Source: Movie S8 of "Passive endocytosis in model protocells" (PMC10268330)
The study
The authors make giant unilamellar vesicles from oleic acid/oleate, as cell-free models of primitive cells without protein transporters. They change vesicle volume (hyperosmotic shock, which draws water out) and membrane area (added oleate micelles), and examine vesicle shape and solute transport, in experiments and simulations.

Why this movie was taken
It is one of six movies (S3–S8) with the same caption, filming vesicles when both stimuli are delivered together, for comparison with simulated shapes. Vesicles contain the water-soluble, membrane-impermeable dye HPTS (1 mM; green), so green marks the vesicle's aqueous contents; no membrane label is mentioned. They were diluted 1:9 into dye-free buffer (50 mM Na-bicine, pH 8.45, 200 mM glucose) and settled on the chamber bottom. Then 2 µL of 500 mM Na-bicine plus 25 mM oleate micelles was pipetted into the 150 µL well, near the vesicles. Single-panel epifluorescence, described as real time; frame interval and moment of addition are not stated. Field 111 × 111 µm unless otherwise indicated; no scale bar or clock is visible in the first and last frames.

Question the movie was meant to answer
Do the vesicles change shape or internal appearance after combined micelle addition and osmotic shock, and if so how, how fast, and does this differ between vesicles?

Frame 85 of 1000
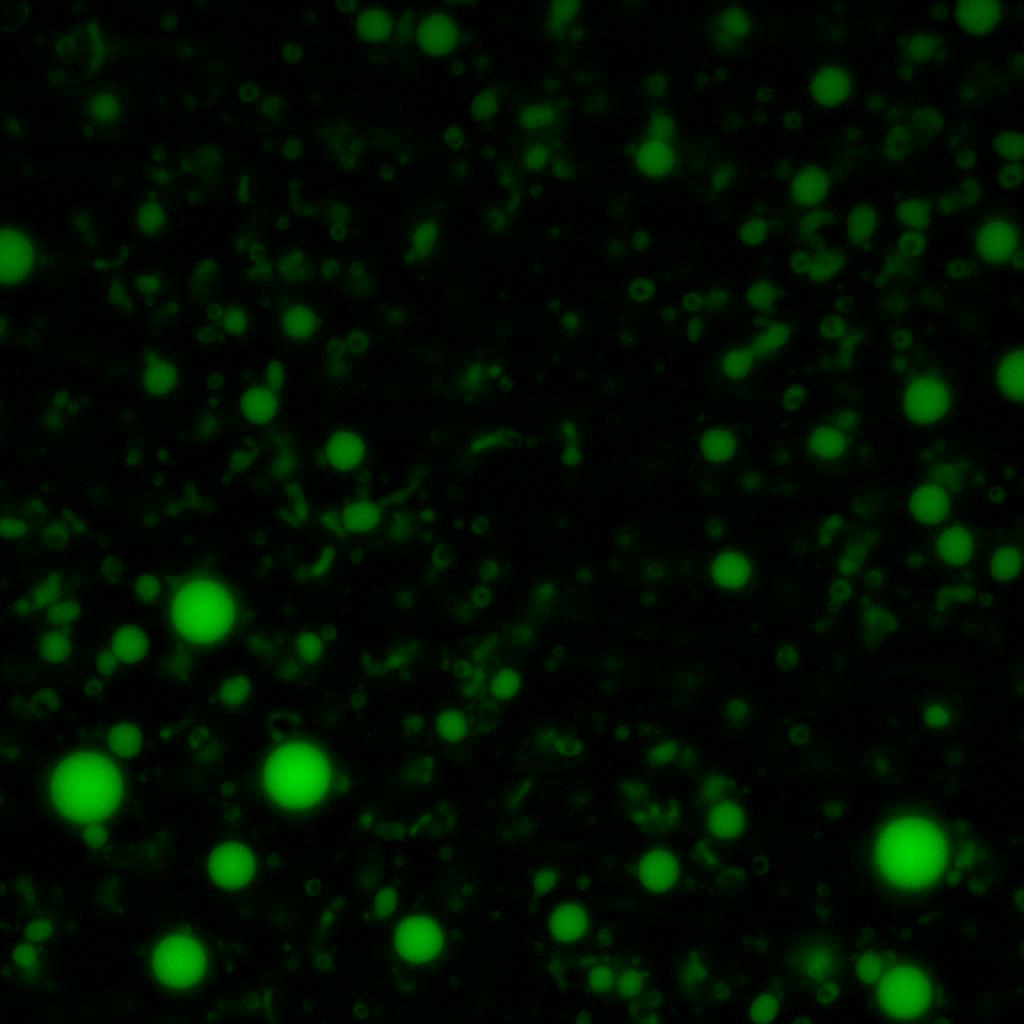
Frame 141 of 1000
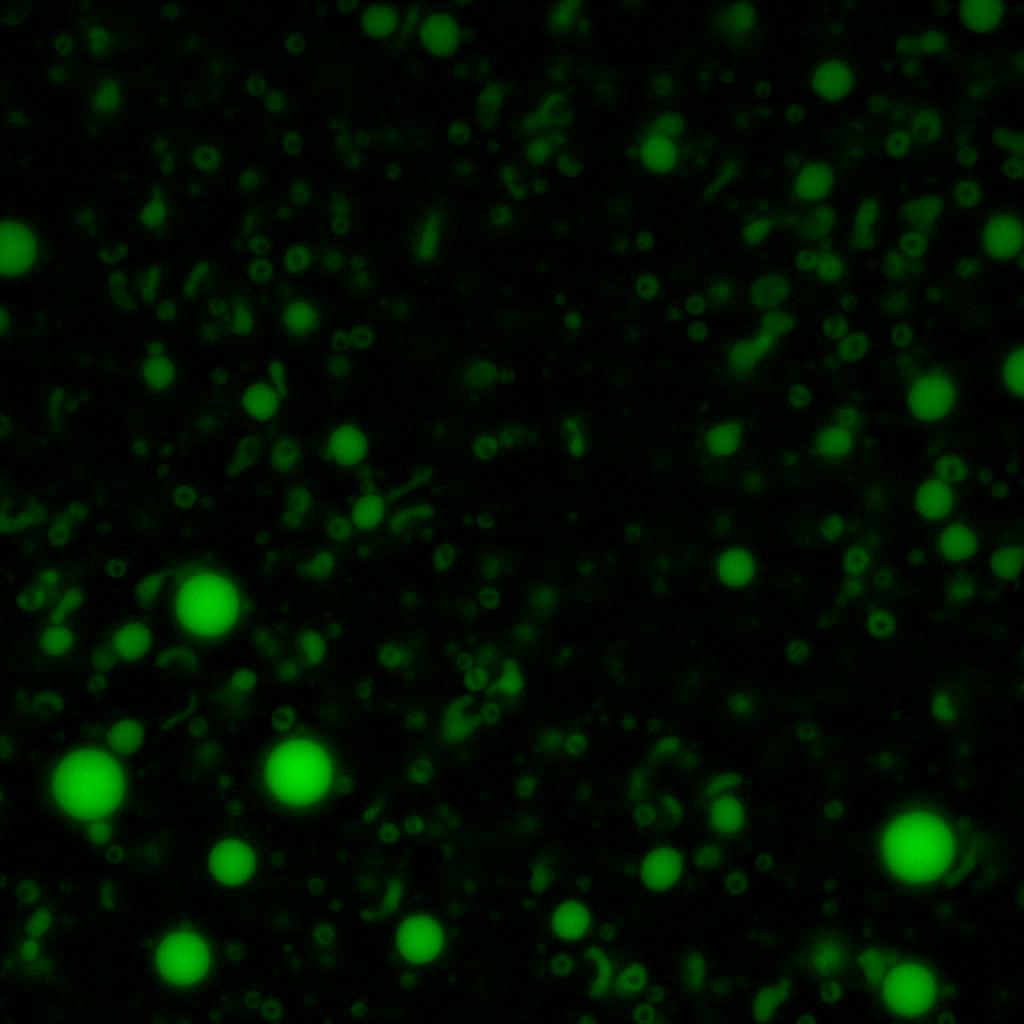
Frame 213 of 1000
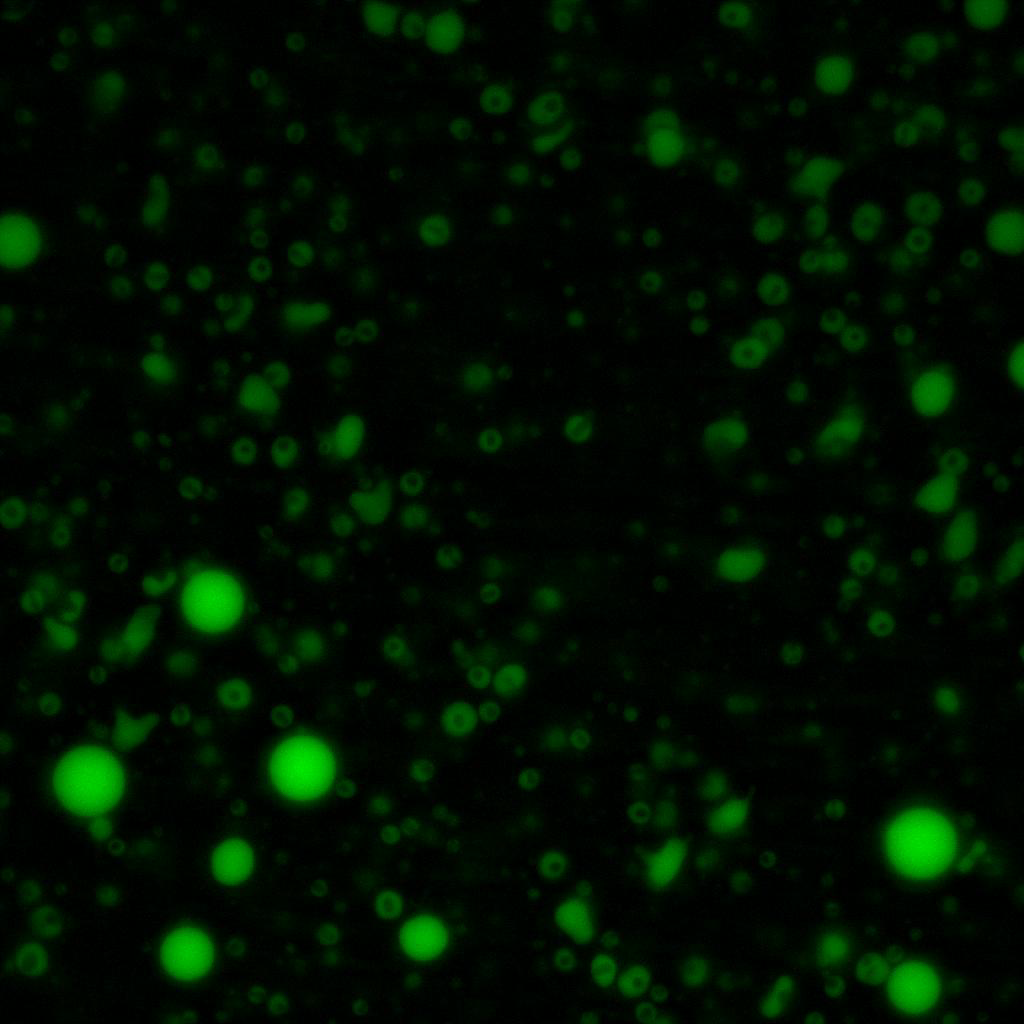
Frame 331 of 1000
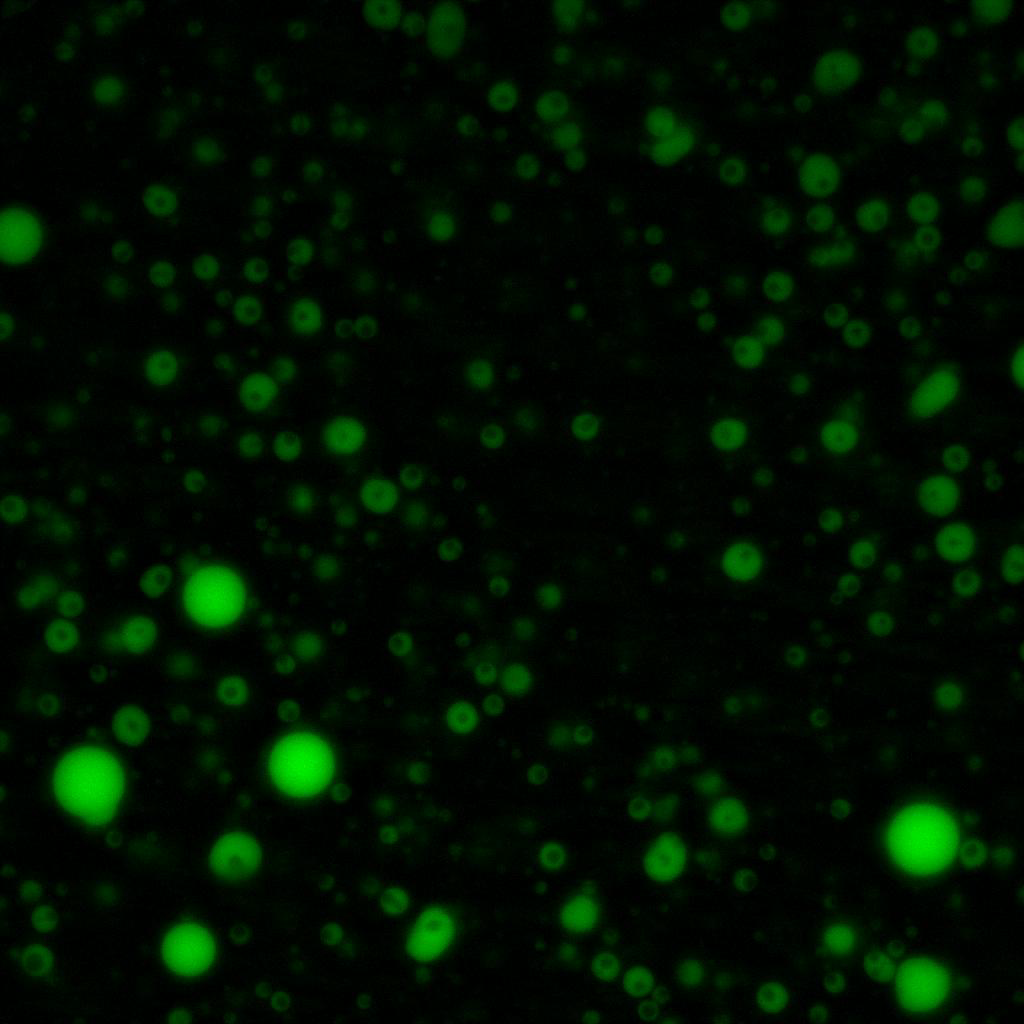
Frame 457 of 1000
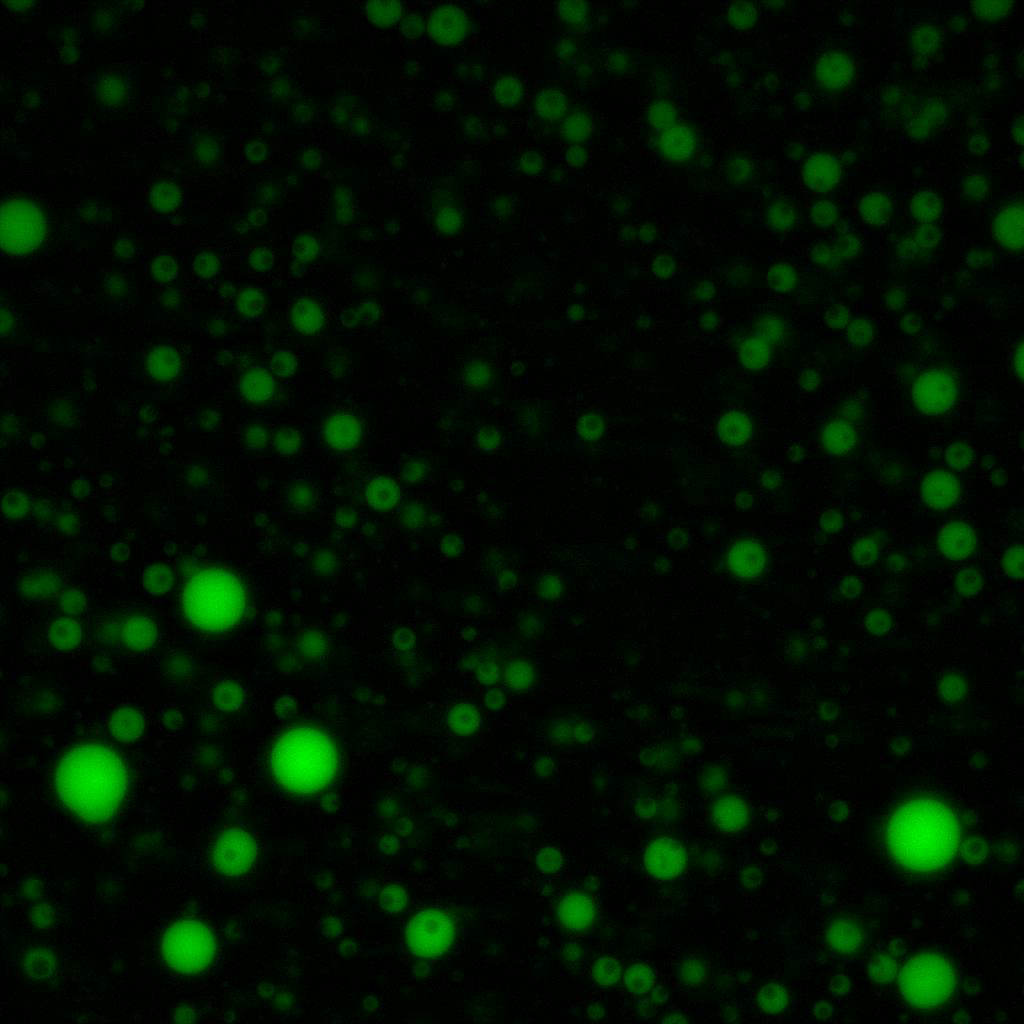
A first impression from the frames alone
A vesicle touching a giant escapes folding, seems to spread on the giant as a wide cap, then rounds up and leaves still filled. Seen: most in-focus vesicles near this size become rods, cups or rings by about frames 141-213, but this one is still a filled disc at frame 286. By frame 314 it is replaced by a smooth bulge on the giant. At frames 571-628 the bulge looks like a cap that is wider than the original vesicle, and it narrows through frame 656 to a round, dim vesicle by about 709. No dim centre is resolved afterwards. The notes read this as overlap or adhesion. They do not explain the missed folding or the apparent widening. Inference: contact may shield the vesicle from the pulse, or its spare membrane may be spent on wetting the giant instead of folding inward, followed by dewetting. In frames 314-457 the bulge also looks nearly as bright as the giant, which a dim vesicle beside it should not be unless giant blur adds to it. Transient hemifusion or a brief neck is therefore worth excluding. Adhesion as an alternative sink for excess area would matter for protocell contact.

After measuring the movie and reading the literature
A vesicle flattens onto a neighbour, then rounds up
After a salt-and-soap pulse that makes many similar vesicles fold inward, one small vesicle beside a giant one changed shape late, suddenly flattened against the giant as a thin cap, and later rounded up again with its dye still inside and no visible inner compartment.

The cause is untested: no membrane dye, z-stack or salt reading exists here. The event is one vesicle in one of five movies examined for it (S3, S4, S6, S7, S8).

Oleate vesicles given salt and micelles together lose volume while gaining membrane, and in this paper the excess membrane folds inward. One vesicle in Movie S8 did something else.

A 2.5 µm vesicle sat at the edge of a 7 µm giant, its centre 49.2 +/- 0.4 px from the giant's for about 245 frames. Around it, vesicles changed shape in order of size (r = 0.86), and 15 of 15 clean ones of comparable diameter had changed by frame 193. This one stayed a disc until frame 285. Within one decoded interval it jumped 6.5 px towards the giant, and by frame 291 it was a 31 x 16 px crescent. It thinned along the giant's outline, became a 44 x 9 px bar at frames 581-590, then recoiled to a 25 x 24 px disc by 701-740.

The widening is real: the vesicle's own image added over the giant still measures as a 23 px disc. Dye was kept to within about 20-30%: excess signal was about 26k before, 31-35k during and 26k after, with imperfect control wedges. One correction: the vesicle does not leave; it returns to its earlier distance.

The best reading is adhesion. A deflated vesicle touching a tense giant can spend spare area on a flat contact instead of an inward cup. Adhered phospholipid vesicles flatten reversibly where free ones become stomatocytes (PMC12550850), and small vesicles form oblate caps on larger ones (PMC12636076). What is left as new is a single fatty-acid case during a pulse.

Evidence against a wider claim: an automated search that recovered this event found none in S3, S4 or S6, and none was seen in S7. Another S8 vesicle against a giant folded at about frames 141-201, so contact alone does not prevent folding. That vesicle, and a tiny one close to the satellite that was a ring by frame 115, also argue against shielding from the pulse. The bar with free ends at 573-601 could be an edge-on oblate without wetting; a reopened bud neck and hemifusion also remain. The late onset is unexplained. Ending without a visible compartment is weak evidence, as half of the listed folded neighbours end without a central dip too.

The passages read, Figs 1 and 5 and the supplement text returned do not mention vesicle-vesicle adhesion.

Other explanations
(1) The vesicle's own prolate/oblate change seen edge-on beside the giant, without true wetting: about 20%. For: isolated vesicles also become rods and bars (aspect up to about 3), and the bar with free ends at 573-601 looks like one. Against: from 287 to about 565 the object hugged the giant's curve, after a step towards it.

(2) A tethered daughter bud whose neck opened into a pear and closed again: about 12%. For: fixed distance before and after; smooth pear outline at 315-457. Against: excess follows the outside of an unchanged circle, total excess is not lost, and size is restored. Both lumens contain HPTS, so exchange cannot be tested.

(3) Reversible hemifusion: about 5%; not separable from adhesion without membrane dye.

(4) Optical overlap, sliding beneath, halo or display artefact: under 3%; injection control, no saturation (sampled crop maxima no higher than 232).

(5) Contact shields the vesicle from the pulse: not supported. A small vesicle close beside the satellite was a ring by frame 115, and a vesicle against another giant folded at about 141-201 (n = 2).

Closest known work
PMC12550850 (passages opened), nearest: weakly adhered phospholipid GUVs flatten on osmotic deflation while free ones curl into stomatocytes; reversible on reinflation. Same: adhesion replaces inward cupping. Differs: phospholipid and controlled deflation. Left as new: one fatty-acid vesicle on another vesicle, transiently, during a salt and micelle pulse.

PMC12636076 (passages opened): small GUVs adhere to larger ones by depletion; lower reduced volume gives flatter oblate caps in the shallow-wrapped state, and light switches wrapping reversibly. Same: vesicle-on-vesicle geometry. Differs: added polymer, and wrapping uses the large vesicle's spare area; here the giant stayed round.

PMC5792463 (abstract only): lectin-crosslinked GUVs go from puncta to long junctions. PMC11187966 (abstract only): photoswitched, reversible condensate engulfment. Six searches showed no fatty-acid vesicle case.

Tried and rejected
Overlap artefact: rejected by injecting the real disc over the giant. Dye loss suggested by the thresholded integral: not supported by the unthresholded wedge integral, within its 20-30% uncertainty. Jump artefact at onset: the giant's fit is continuous through frames 279-295. Shielding by contact: not supported. Repeats: S4 detector hits are the giant's own facets; satellites seen in S3, S4 and S6 show no comparable spread and recoil, and the S7 neighbour, touching at first, separated and then folded inward, so it is not a test of folding in contact. First tracking pass was contaminated by objects already non-round; replaced by a check.

Measurements against or unexplained: the final central dip is a weak criterion, since of 14 listed clean vesicles (brightness over 60, under 36 px) that changed shape, 7 end with a dip of about 0, so a hidden compartment cannot be excluded; the giant's centre brightens from 188 to about 220 at constant radius, cause unknown; the satellite's thresholded area is about 9% larger at 701-740 than at 61-120, then smaller late, when the fit is poor. The 15 comparison vesicles were not checked for contacts of their own.

